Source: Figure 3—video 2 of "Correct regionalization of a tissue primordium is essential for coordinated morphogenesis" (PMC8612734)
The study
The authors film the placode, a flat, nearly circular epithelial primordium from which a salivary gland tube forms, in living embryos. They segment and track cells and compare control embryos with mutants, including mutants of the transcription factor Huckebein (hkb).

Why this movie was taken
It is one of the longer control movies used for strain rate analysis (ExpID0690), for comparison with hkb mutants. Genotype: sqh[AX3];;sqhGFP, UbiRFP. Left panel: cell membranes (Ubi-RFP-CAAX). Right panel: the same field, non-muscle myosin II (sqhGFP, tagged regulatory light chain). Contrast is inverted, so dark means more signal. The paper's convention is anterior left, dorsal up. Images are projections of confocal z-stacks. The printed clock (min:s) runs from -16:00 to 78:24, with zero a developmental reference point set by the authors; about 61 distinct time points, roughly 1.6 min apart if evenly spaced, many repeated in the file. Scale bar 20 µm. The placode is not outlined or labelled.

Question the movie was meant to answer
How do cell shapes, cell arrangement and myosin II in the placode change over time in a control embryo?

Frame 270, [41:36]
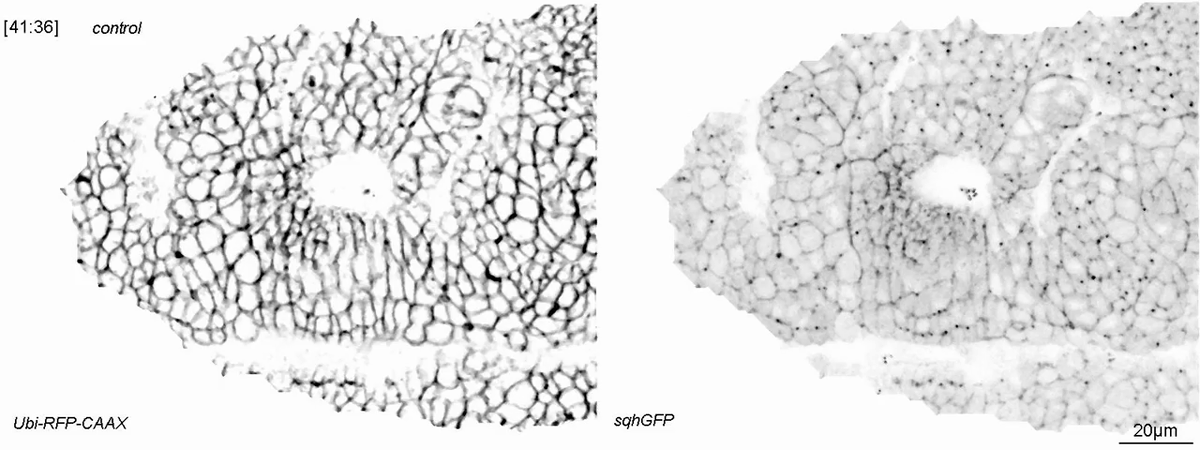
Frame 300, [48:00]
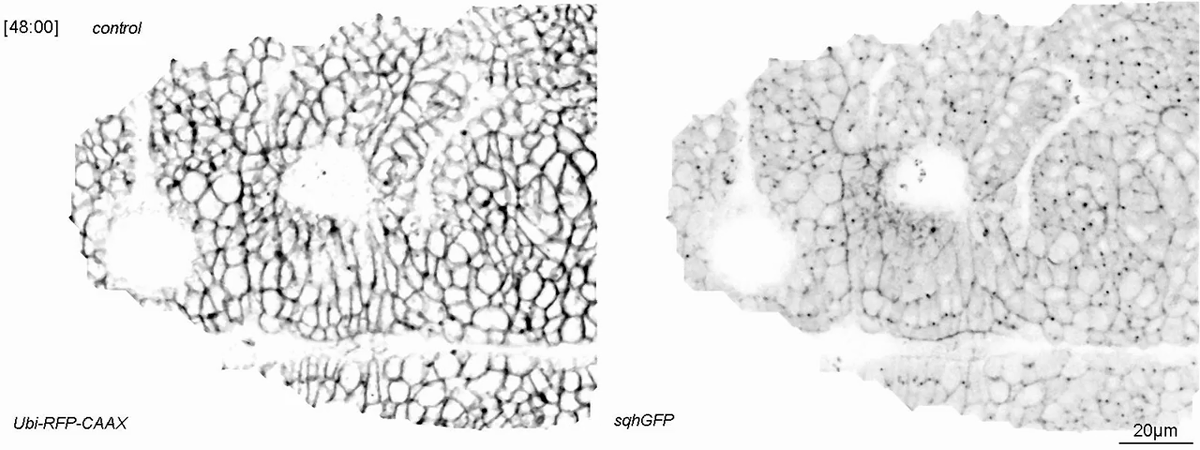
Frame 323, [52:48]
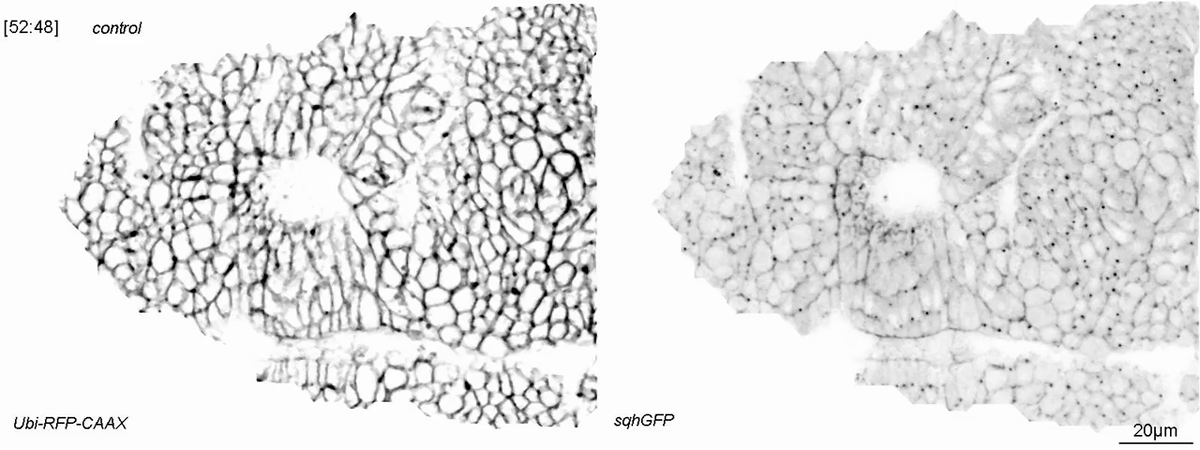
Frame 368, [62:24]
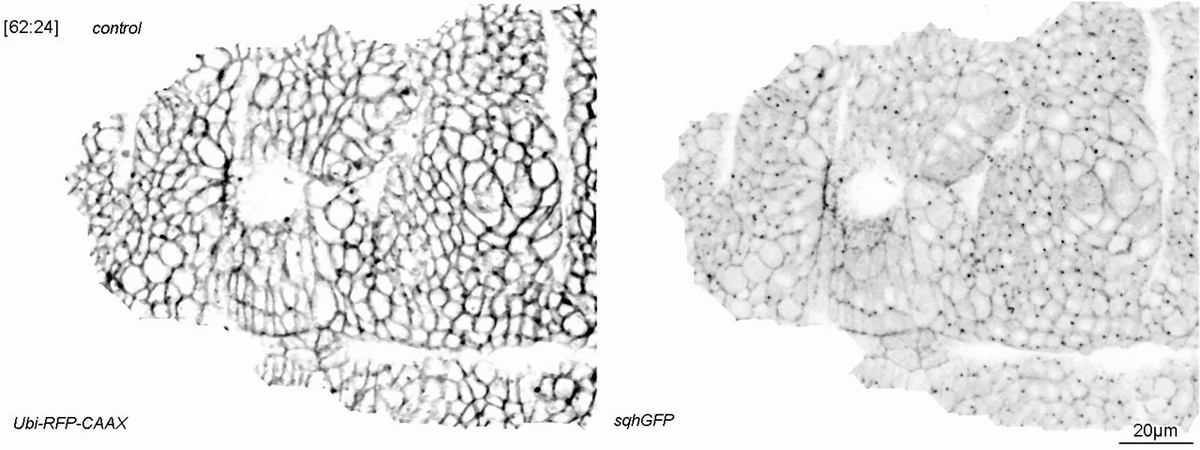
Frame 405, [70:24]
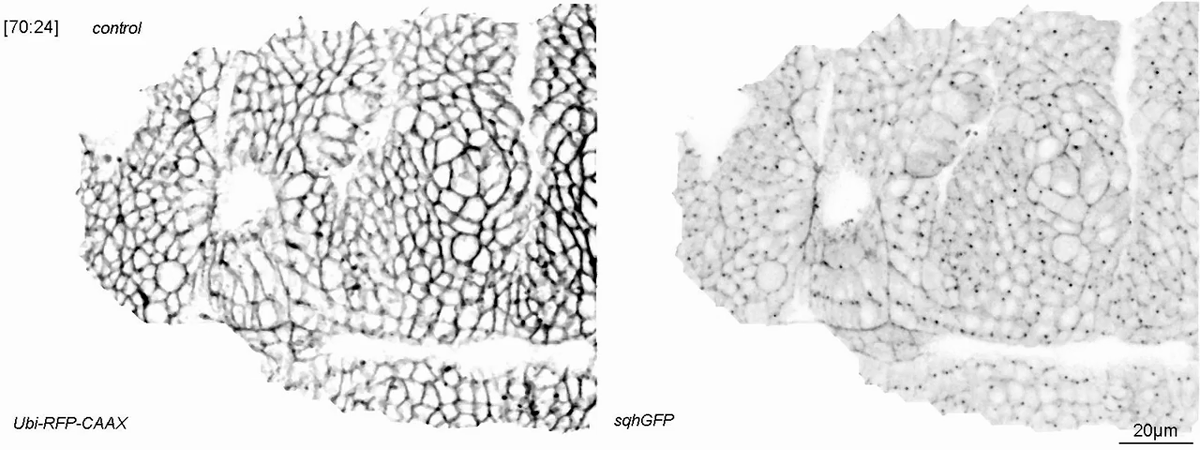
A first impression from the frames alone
A second, inner myosin contour closes on the pit while staying scalloped. Seen: a myosin line inside the outer cable becomes visible by 41:36. Its anterior limb runs parallel to the anterior cable, and its ventral part bulges cell by cell. It closes toward the pit until it is a dense line at the rim at 78:24. The outer anterior and posterior lines are straight. Established: boundaries under high line tension usually straighten, and duct cells lie nearest the midline and internalise later. Inference: this is probably the secretory-duct border, but its scalloping suggests lower line tension than the outer cable. It may be carried in by the pit, or be a moving edge of cells with high myosin, rather than a purse string. The background describes no second contour.

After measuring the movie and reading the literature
Weak myosin line near probable gland–duct border
In one filmed fly embryo, a myosin line between the forming salivary gland's opening and the midline lies where gland cells probably meet future duct cells; it moves toward the opening and clearly exceeds ordinary cell edges in only 4 of 9 measured frames, all late, while a second embryo shows it only weakly.

What could not be tested comes first. No movie combines myosin with a duct-fate marker, junctions were not tracked individually, and there is no laser cut. Cell fate, cause and tension are inference.

Secretory cells enter the embryo first, and duct precursors beside the ventral midline follow. The first reader saw a myosin line between pit and midline and proposed that it is their border.

Seen: the line can be traced from about 43 to 78 min and is faint earlier. Against about 120 translated junction paths per frame, its myosin is above the control median in 9 of 9 frames but above the 95th percentile in only 4 of 9, none before frame 348. Membrane on the same path is also high at 318 (percentile 88) and 446 (98), so overlap or folding may contribute there. Hand-set waypoints favour the line.

It moves: pit distance falls from 29 to 10 um over nine frames, with one small reversal, and distance to the midline line rises from 9.9 to 17.3 um in five. It does not reach the rim.

The scalloping claim does not hold. Early path/chord is 1.08-1.37, more than the anterior cable's 1.01-1.03, but it is below the ordinary-junction median in 9 of 9 frames. It is straight in both traces in 2 of 4 late frames; the other two disagree. Lower tension is therefore unsupported.

In the second control embryo the arc is visible by eye, but 0 of 4 frames exceed the 95th percentile and the pit distance barely changes (24.7, 25.8, 22.5 um). The mutant movies are partly masked and not decisive.

Border identity is the best inference, about 0.75. About two rows lie below the line by eye, the Methods call the two most ventral rows duct cells, and Figure 1A'' has the same geometry. One Fkh-GFP embryo shows a similar edge, but that movie ends at 32 min and marks nuclei. The pit side is darker in 11 of 12 frames, by little.

The source shows the border but draws the cable open ventrally. The nearest known paper, Roper 2012, describes the outer cable closing on the midline. What may be new is only a weak, late line on the probable duct border in one embryo. Figure 4, Figure 3 supplement 1 and the remaining supplements were not opened, for lack of calls; Zasp52 figures were not visible. Searches found no description, which is weak evidence.

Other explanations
1. Ordinary cell outlines at a contrast step between darker secretory and paler duct cytoplasm: about 0.45 for frames 281-318 (0 of 3 above the 95th percentile) and for ExpID0618 (0 of 4); about 0.2 for 348-446 (4 of 6 above). Against: membrane is unremarkable (28-79) in 5 of those 6.
2. Fold or projection edge: about 0.1 in general; about 0.35 as a contributor at 446 (membrane percentile 98) and 318 (88). For: with hand-set waypoints a fold could be picked. Against: the line follows cell outlines.
3. Part of the known circumferential placode cable: about 0.3, partly compatible with the best explanation. Roper 2012 closes the cable ventrally on the midline cable; against simple identity, that midline line is separate, 10-17 um below, in 5 of 5 frames.
4. Moving edge of high-medial-myosin cells crossing fate borders: about 0.15, since junctions were not tracked. Against: the medial mesh near the pit is a separate, more dorsal band.
5. Active purse-string instead of a passively carried edge: cannot tell, about 0.3. For: late enrichment and straightening in 2 of 4 late frames. Against: trace-dependent values in the other 2, no cut, little movement measured in ExpID0618.

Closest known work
Nearest: PMC3562440 (Roper 2012, opened, passages). Same: myosin line at the edge of the secretory domain that contracts with invagination; set by a Crumbs step, strongest in the dorsal half; myosin raised in secretory cells; outer cable smooth and tense by ablation. Differs: ventral closure is by the midline cable; no separate line at the duct border in passages read. What is left as possibly new: only that a weak, late line lies on the probable duct border, 10-17 um from the midline line.
PMC7008249 (opened, passages): Rok polarised at Crumbs steps at several fate borders; a possible mechanism, not tested here.
PMC10112930 (opened, passages): Zasp52 in the placode cable and in cables around duct-forming cells in head involution; figures not visible to me and may contain this line.
PMC12448320 (opened, passages): review; cables at fate boundaries are a common theme.
PMC12043239 (opened, passages): secretory/duct split through EGF and Fkh; duct forms after secretory cells internalise.
PMC6089598 (opened, passages): circumferential cable and polarised junctional myosin; no duct-border line in passages read.
PMC8612734: source.

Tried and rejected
First random-path comparison gave no output; rerun on cropped routes. Contour/cytoplasm ratio set aside as a test, since any junction passes. Cell-by-cell scalloping was tested by path length and not upheld. Claim that the line is nearly straight late narrowed: traces in checks disagree at 423 and 438. Claim that membrane is unremarkable until the last frame withdrawn: percentile 88 at 318. Claim that the arc in ExpID0618 moves to the pit withdrawn as a measurement: 24.7, 25.8, 22.5 um, with one frame unmeasured. The midline line, used as a straight reference, was itself traced wavy in 2 of 5 frames (1.13, 1.22), so it is not used as one. ExpID0618 path/chord was 1.19, 1.01, 1.13, 1.08: no clear trend. Mutants give no clean control. Waypoints were hand-set and favour the selected line.

